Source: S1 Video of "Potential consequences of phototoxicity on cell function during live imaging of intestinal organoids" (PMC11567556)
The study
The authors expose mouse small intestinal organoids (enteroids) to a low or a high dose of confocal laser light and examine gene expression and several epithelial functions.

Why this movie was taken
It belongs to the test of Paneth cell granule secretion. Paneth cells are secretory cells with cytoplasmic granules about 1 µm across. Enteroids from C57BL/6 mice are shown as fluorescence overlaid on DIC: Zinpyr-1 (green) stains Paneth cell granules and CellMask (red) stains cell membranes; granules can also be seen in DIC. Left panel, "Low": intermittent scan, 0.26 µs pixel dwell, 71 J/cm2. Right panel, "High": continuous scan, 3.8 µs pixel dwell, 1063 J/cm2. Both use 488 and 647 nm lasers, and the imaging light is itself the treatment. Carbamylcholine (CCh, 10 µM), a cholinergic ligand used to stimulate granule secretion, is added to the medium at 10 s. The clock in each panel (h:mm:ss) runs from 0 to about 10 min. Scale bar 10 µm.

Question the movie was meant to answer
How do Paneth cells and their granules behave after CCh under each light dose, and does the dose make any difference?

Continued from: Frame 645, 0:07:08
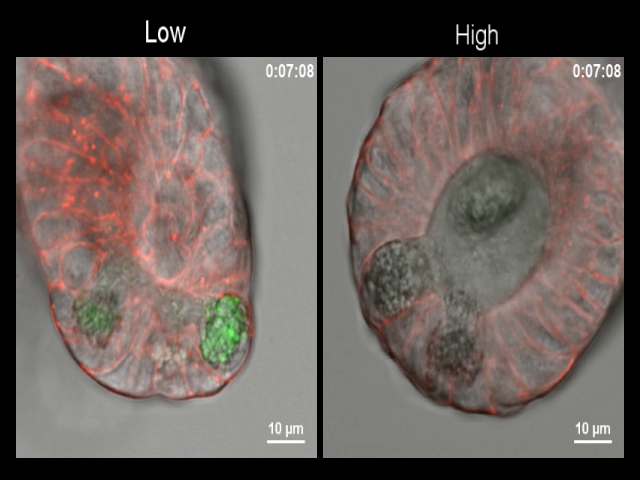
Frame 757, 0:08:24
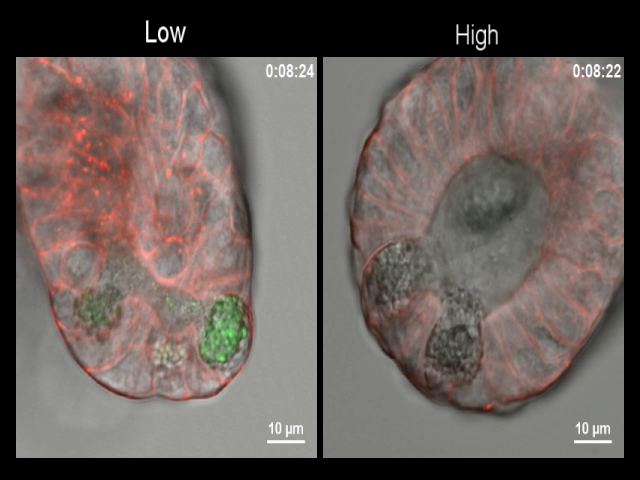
In Low, zinc-bearing material gathers in the lumen beside the right Paneth cell, but its source is uncertain. Faint Zinpyr-1-positive specks there become more numerous over about a minute. The right cell's granule mass barely changes in size, so a small apical release is possible, as is drift of undissolved granule material from its neighbours. Cell outlines also shift gradually, so some specks may simply have come into focus. The left cell's remnant looks dimmer and looser, with similar ambiguity, while the middle cell's basal granules remain as a reserve, their Zinpyr-1 signal slightly recovered as the plane drifts.

In High, a focus step between 7:45 and 7:58 gives a clear view of partial discharge. The lower Paneth cell keeps a dense granule mass in its basal two thirds, ending in a sharp, dark front. Beyond it, pale material and granule-like beads fill the open neck and spill 2 µm or so past its old apex into the lumen. They stay there as a plug, so release seems to have outrun dissolution or clearance. All this material lacks Zinpyr-1 signal, as expected after bleaching. Two thin-walled bulges now stand on the basal surface, 7–9 µm wide. Since they were visible before the focus step as well, they are probably true blebs, consistent with light damage, while Low's border remains smooth.

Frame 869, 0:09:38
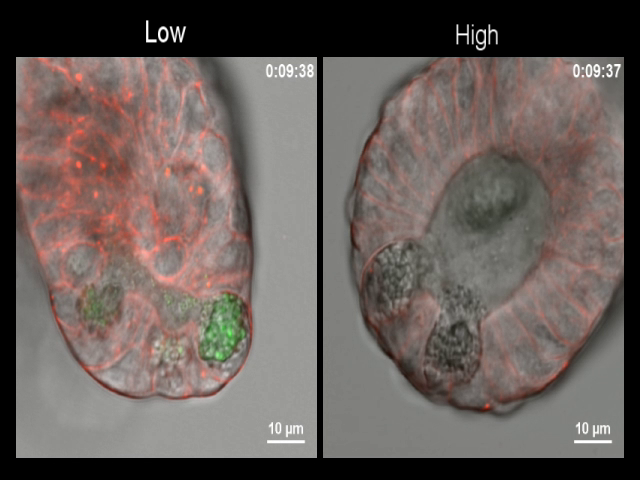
The Paneth cells end the ten-minute test much as they were in the last minutes, with reserves in both enteroids and no clear new discharge. In Low, the right cell's Zinpyr-1-bright mass keeps its overall size, with weakly labelled granules at its apical corner and base. The specks in the adjoining lumen persist without building up further, so there is no sign of continued release there. The left cell's dim mass and the middle cell's basal granules also remain, their contrast shifting slightly as neighbouring outlines drift with focus. Secretion probably came mostly as an early burst, perhaps limited by fading calcium signalling or by fewer granules ready to fuse.

In High, DIC still resolves granules in both cells, almost without Zinpyr-1 signal, but in masses about a third smaller than at 1:00, and the lower cell's granular plug stays at its mouth. The blebs persist and the larger one beside the upper Paneth cell swells slowly, pointing to light damage of the epithelium. Overall, Low's middle cell emptied furthest and its contents dispersed best, which fits high-dose light weakening the CCh response. Yet Low's right cell lost less than either High cell, so one enteroid per dose, with drifting focus, can't settle it.

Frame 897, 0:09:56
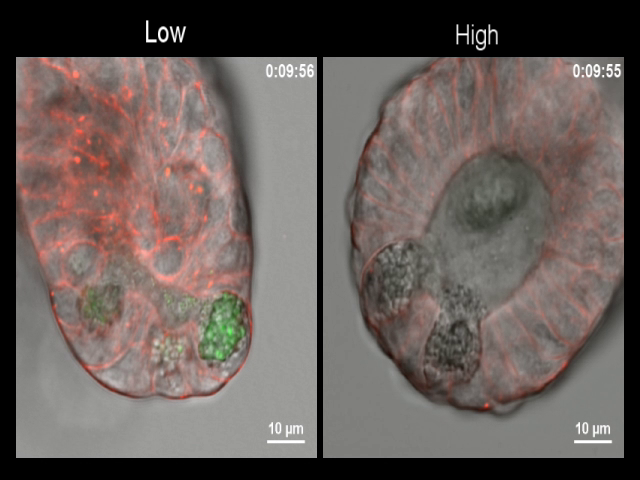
The Paneth cells make no clear new release in these last 18 seconds, so both enteroids finish with granules in reserve. In Low, the middle cell's basal granules stand out slightly more and the right cell's Zinpyr-1-bright mass changes outline a little. Neighbouring CellMask borders and bright spots shift gradually too, so slow focus drift explains this better than restocking or secretion. The spots are perhaps internalised membrane dye or debris. The luminal specks beside the right cell neither build up nor clear, which suggests that flow there has nearly stopped. The round body beside the left cell has a finely granular centre, so its smoother look at about seven minutes wasn't good evidence against a secretory cell.

In High, DIC shows the remaining granules and the lower cell's plug unchanged, without Zinpyr-1 recovery or added luminal material. The basal blebs are still there and do not retract. High-dose light has thus probably injured the epithelium, while both Paneth cells discharged only in part. A weaker CCh response at high dose remains plausible, but unproven.

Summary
Paneth cells at the crypt base store antimicrobial granules and release them at their apical membrane into the lumen. From other work, CCh should trigger this through muscarinic receptors and calcium, neither of which is reported here. Through about 1:00, 50 s after CCh, the granules stayed in place; apparent losses came with handling or focus changes. Release then began in both enteroids at about the same time. In Low, the middle cell emptied from its apex, its mass falling from about 18 to 10 µm by 2:15 and 6 µm by 4:44, while a faintly Zinpyr-1-positive pool opened the narrow lumen. The left cell later looked depleted, though focus clouds its timing, and the right cell kept most of its granules to 9:56. From about 4:05 luminal specks flowed some 15 µm along the lumen, then slowed. In High, the upper cell's mass drew back about 5 µm by 2:15, leaving a smooth pocket, and the lower cell's apical third turned into a pale granular plug that stayed at its mouth. Both then kept about two thirds of their granule area. High's Zinpyr-1 was already fading before CCh and had almost vanished by 3:29. Thin-walled blebs rose from High's basal surface from about 5:50.

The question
The movie answers partly. CCh was followed by discharge at both doses, best seen by comparing 1:00 with 2:15, 3:29 and 4:44. By DIC area in single planes, Low's middle cell lost roughly two thirds, its left cell perhaps up to half and its right cell about a quarter, while the two High cells lost roughly a third to two fifths each. Released contents spread along Low's lumen but stayed as a plug at one High cell. Comparable enteroids given 10 µM CCh lost about 70% of granule area in 30 min [PMC6389922]. High's Zinpyr-1 loss is mostly bleaching and should not be counted as secretion. All this fits a somewhat weakened response at high dose, together with basal blebbing. With one enteroid per dose, few cells, drifting focus, no unstimulated control and overlapping losses, the movie cannot establish a dose effect on secretion.

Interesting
1. Low's neighbouring Paneth cells respond unequally: the middle one mostly empties while the right one stays stocked. They may differ in maturity, receptors or calcium coupling. I am fairly sure of the difference, not its cause. Calcium imaging with 3D granule counts, then staining the same cells, would test this.

2. Released material stays as discrete specks. In Low they travel along the lumen, while at High's lower cell they remain at the mouth. Granule contents may dissolve slowly and need fluid flow to clear them. I am fairly sure of the movement in Low before 5:20, less sure what the specks are. Tagged lysozyme or defensin, with fluid secretion blocked, would test this.

3. High's lumen section enlarges, from roughly 23 by 21 µm at 1:00 to 32 by 31 µm at 5:52. It grows gradually between focus steps, so cholinergic chloride and fluid secretion may contribute, but slow focus drift could do the same and my confidence is low. Volumetric imaging with and without CCh or chloride transport inhibitors, at both doses, would decide.

4. High's basal blebs appear only after minutes of heavy light, and Low has none. I am fairly sure they are real, because they show in several planes; whether light rather than CCh causes them needs high-dose light without CCh.

